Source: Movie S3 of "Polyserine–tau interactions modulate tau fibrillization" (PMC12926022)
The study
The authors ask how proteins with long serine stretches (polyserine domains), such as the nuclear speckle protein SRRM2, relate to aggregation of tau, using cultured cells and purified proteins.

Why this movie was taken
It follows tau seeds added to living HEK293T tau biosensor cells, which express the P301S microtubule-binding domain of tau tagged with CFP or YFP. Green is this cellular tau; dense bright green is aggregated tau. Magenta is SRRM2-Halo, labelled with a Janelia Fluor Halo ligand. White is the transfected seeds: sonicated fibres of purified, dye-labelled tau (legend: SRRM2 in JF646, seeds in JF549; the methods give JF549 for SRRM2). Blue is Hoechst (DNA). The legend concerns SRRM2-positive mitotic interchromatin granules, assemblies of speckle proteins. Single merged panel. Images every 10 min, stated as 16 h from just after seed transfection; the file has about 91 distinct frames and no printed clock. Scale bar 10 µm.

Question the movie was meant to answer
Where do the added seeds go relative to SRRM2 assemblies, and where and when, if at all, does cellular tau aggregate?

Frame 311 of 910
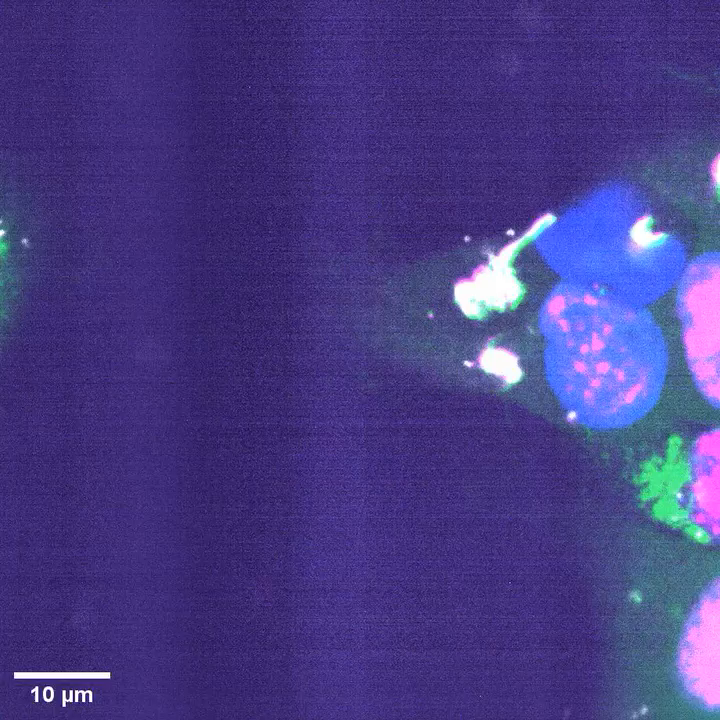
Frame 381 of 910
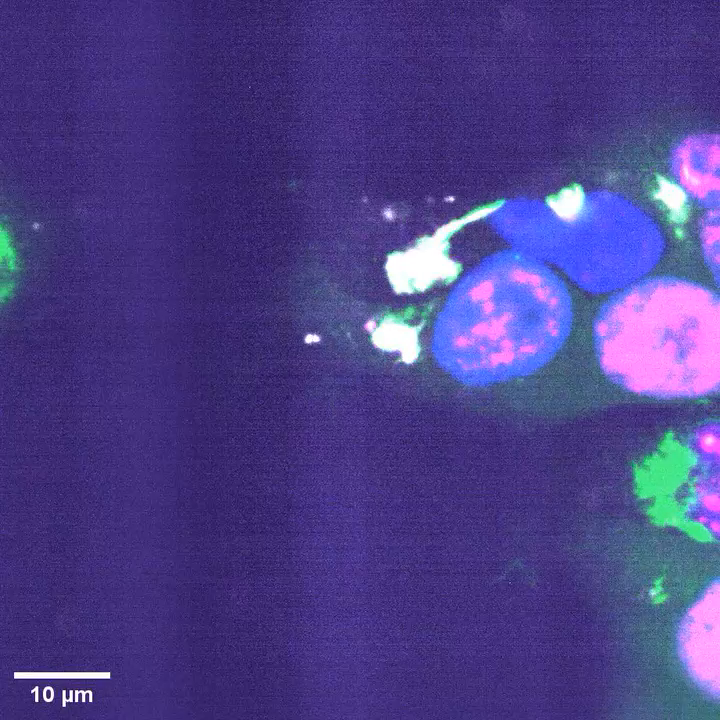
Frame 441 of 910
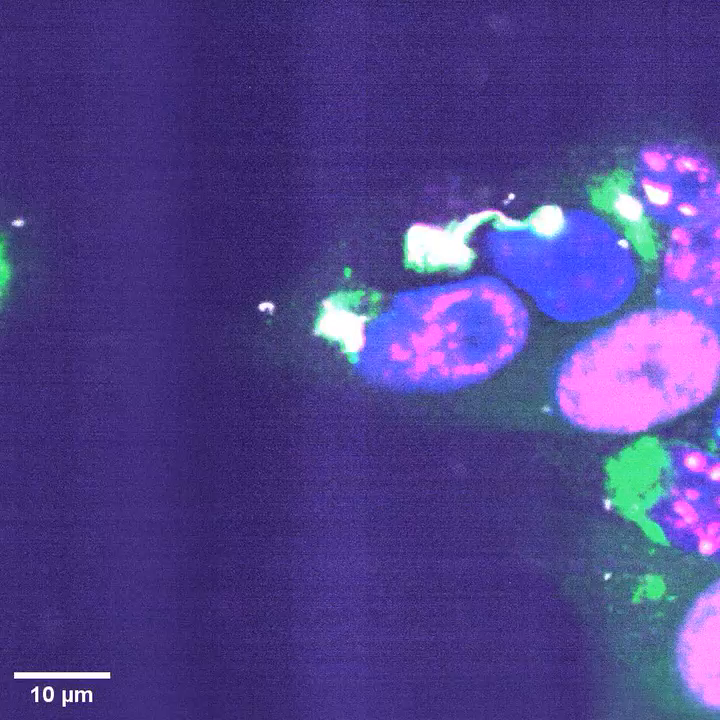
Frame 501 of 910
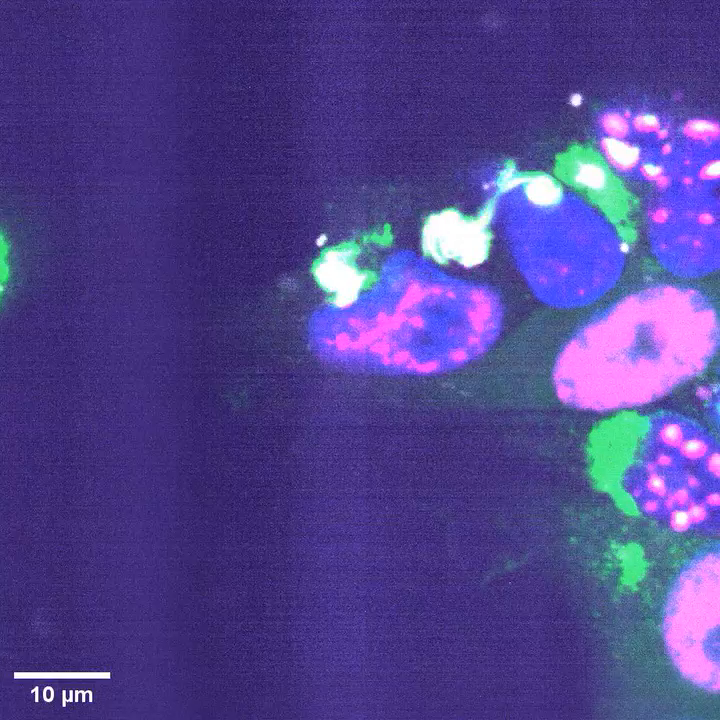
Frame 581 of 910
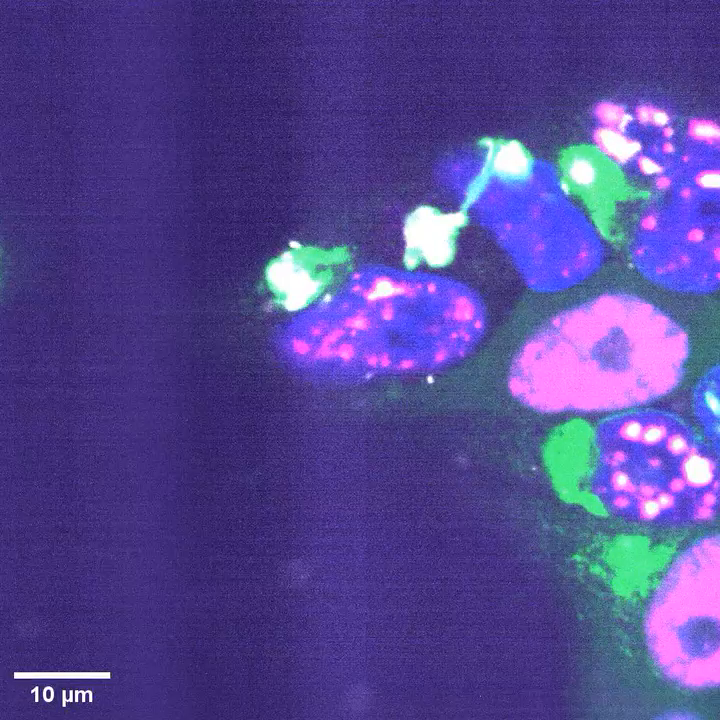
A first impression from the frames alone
Aggregate layers may record cell-cycle history: a core containing SRRM2 or seed from mitosis, and later growth of tau alone. Seen: the lower cell's aggregate starts on a post-mitotic SRRM2 granule and keeps a bright mixed-signal part. From about 6 h nearly all new material is tau without obvious SRRM2, added as a separate cap on the side facing the nucleus. The neighbour has a compact mixed core and a spreading tau-only fringe. Several clusters in cells not seen dividing are tau-only from the start. Inference: SRRM2 is included only while it is cytoplasmic around mitosis and is not recruited once re-imported, so composition could serve as a timestamp. This predicts that SRRM2 marks an early site but is not needed for elongation. Merged signal means the core could instead be seed or simply brighter tau.

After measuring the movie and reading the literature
Tau outgrows its early mixed core
In 6 of 13 tau aggregates followed in four films, a small part mixed with granule protein or seed was outgrown by nearly pure tau, but 4 of those 6 were in cells not seen to divide, so the layers do not show whether a cell has divided.

The proposal was that tau aggregates carry a record of division: a core with SRRM2 or seed from mitosis, then tau alone. The decisive tests, two-dye pulse-chase and arrested cells, cannot be run on these films, and divisions before filming are invisible. What can be counted speaks against the record.

I followed 13 aggregates in four films. All 3 in cells seen dividing contain mixed material, but so do 4 of 10 in cells not seen dividing, a difference chance could give (p about 0.12). A mixed part outgrown by tau occurs in 6 of 13, and 4 of those 6 had no seen division: the neighbour in this movie, one in Movie S4 and two in Movie S6. One cell that aggregated during its own division made little cap. An earlier paper by this group counted 51 SRRM2-positive aggregates: 41.2% began at speckles independent of mitosis, 25.5% at mitotic granules and 33.3% gained SRRM2 afterwards. SRRM2 in an aggregate therefore shows neither division nor early inclusion.

The layers themselves are seen, within limits. In the lower cell the red-positive granule covers about 11 square micrometres at 3 and at 5.3 hours while tau fills it. From 6.2 to 9.5 hours the aggregate gains 20 square micrometres, 2.0 mixed and 15.6 tau-only. But the mixed part also grew by 3.6 just before, and rises again late while the cap shrinks; over the whole span it gains 9.7 against 15.8 for tau-only. The late mixed rise survives every threshold. Fringes keep slightly more red than pure tau clusters, so the cap is low in SRRM2 or seed, not shown to be free of it.

For this one aggregate the core is SRRM2 with tau: the authors' separate channels at 5:10 show both strong and seed weak (Fig. S3A), and large tau clusters show no red bleed. For the neighbour and the S6 aggregates the inner part may be seed. In Movie S4 the mixed signal fades to a pale remnant, so the mark is not durable. In Movie S5 the core shrinks as tau grows, so there is no fixed-core rule.

The best reading is that tau starts at a granule or seed and outgrows it. Why later growth takes in little SRRM2 is untested; rising nuclear signal only fits with SRRM2 being in the nucleus. Cores with tau halos are visible in Fig. 1D and 1E, and the earlier paper already argues for an early role of granules. What remains new is one area time course.

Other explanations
1. Core is retained seed. Lower S3 cell 0.1: separate channels show weak seed. Neighbour and the two S6 cores: open, about 0.4; the S6 inclusions look white and no channels were available for them. Several tau-only aggregates start beside white seed dots (S3 at 281; S5 at 301).
2. Core is brighter tau bleeding into red, 0.05. Large saturated tau-only clusters have red 66-71, below cytoplasm at 74-80. Tau above the display range cannot be measured.
3. Division sets the layers, 0.03 as a rule. For: 3 of 3 against 4 of 10, which chance explains (p about 0.12). Against: the 4, the published counts, and the upper S3 cell, which divided and made little cap. S4's mixed signal falls from 3.5 um2 to 0-0.5 by threshold, although a pale remnant is still visible, so the mark is not durable. Part of S4's growth is merger with a second tau-only clump.
4. Late SRRM2 unlabelled, 0.1. Ligand was added at plating; no wash is stated in the passages read. Rising nuclear red argues against it without excluding it.
5. Channel offset or focus, 0.05 for the cap at 6-9.5 h; plausible for the late mixed rise and the falling cap area.

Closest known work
PMC9934293 (passages opened), nearest: same cells; tau starts at SRRM2+ MIGs and speckles; PNN 'remains associated while the tau aggregates are growing'; 51 aggregates counted by mechanism; growth rate similar with or without a granule, which 'suggests that association with a MIG or CS likely affects an early step'. This already covers the prediction of an early site not needed for growth, and contradicts the timestamp. What is left: a core-versus-cap area time course, not found in the passages read.
PMC12934672 (passages opened): preprint on nuclear speckle tau after cytoplasmic aggregates, 80% without mitosis; relevant to late white nuclear speckles here, not to layers.
PMC12926022: the source, opened. PMC8243890: abstract listing only.

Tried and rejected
Four-channel unmixing: impossible from three saturated colours. Core gradients: rejected for saturation. Blur as sole source of fringe red: not enough for the neighbour, where red reaches a plateau. Late nuclear segmentation picked wrong nuclei (311, 451, after about 771) and lost area after 511, so nuclear red is quoted only for 331-511. Fixed core size as a general rule: rejected by S5 and by later growth in S3. The extra S6 test was run to find layered aggregates without a seen division and found 2 of 3. In S6, tau itself is yellow-green with high red, so blue was used for 'mixed', and a merged last frame (1001) was not used. Tests that cannot be run here: separate channels after 5:10, divisions before the films, two-dye pulse-chase, arrested cells. Searches for layers, division history and pulse labelling found no closer paper.

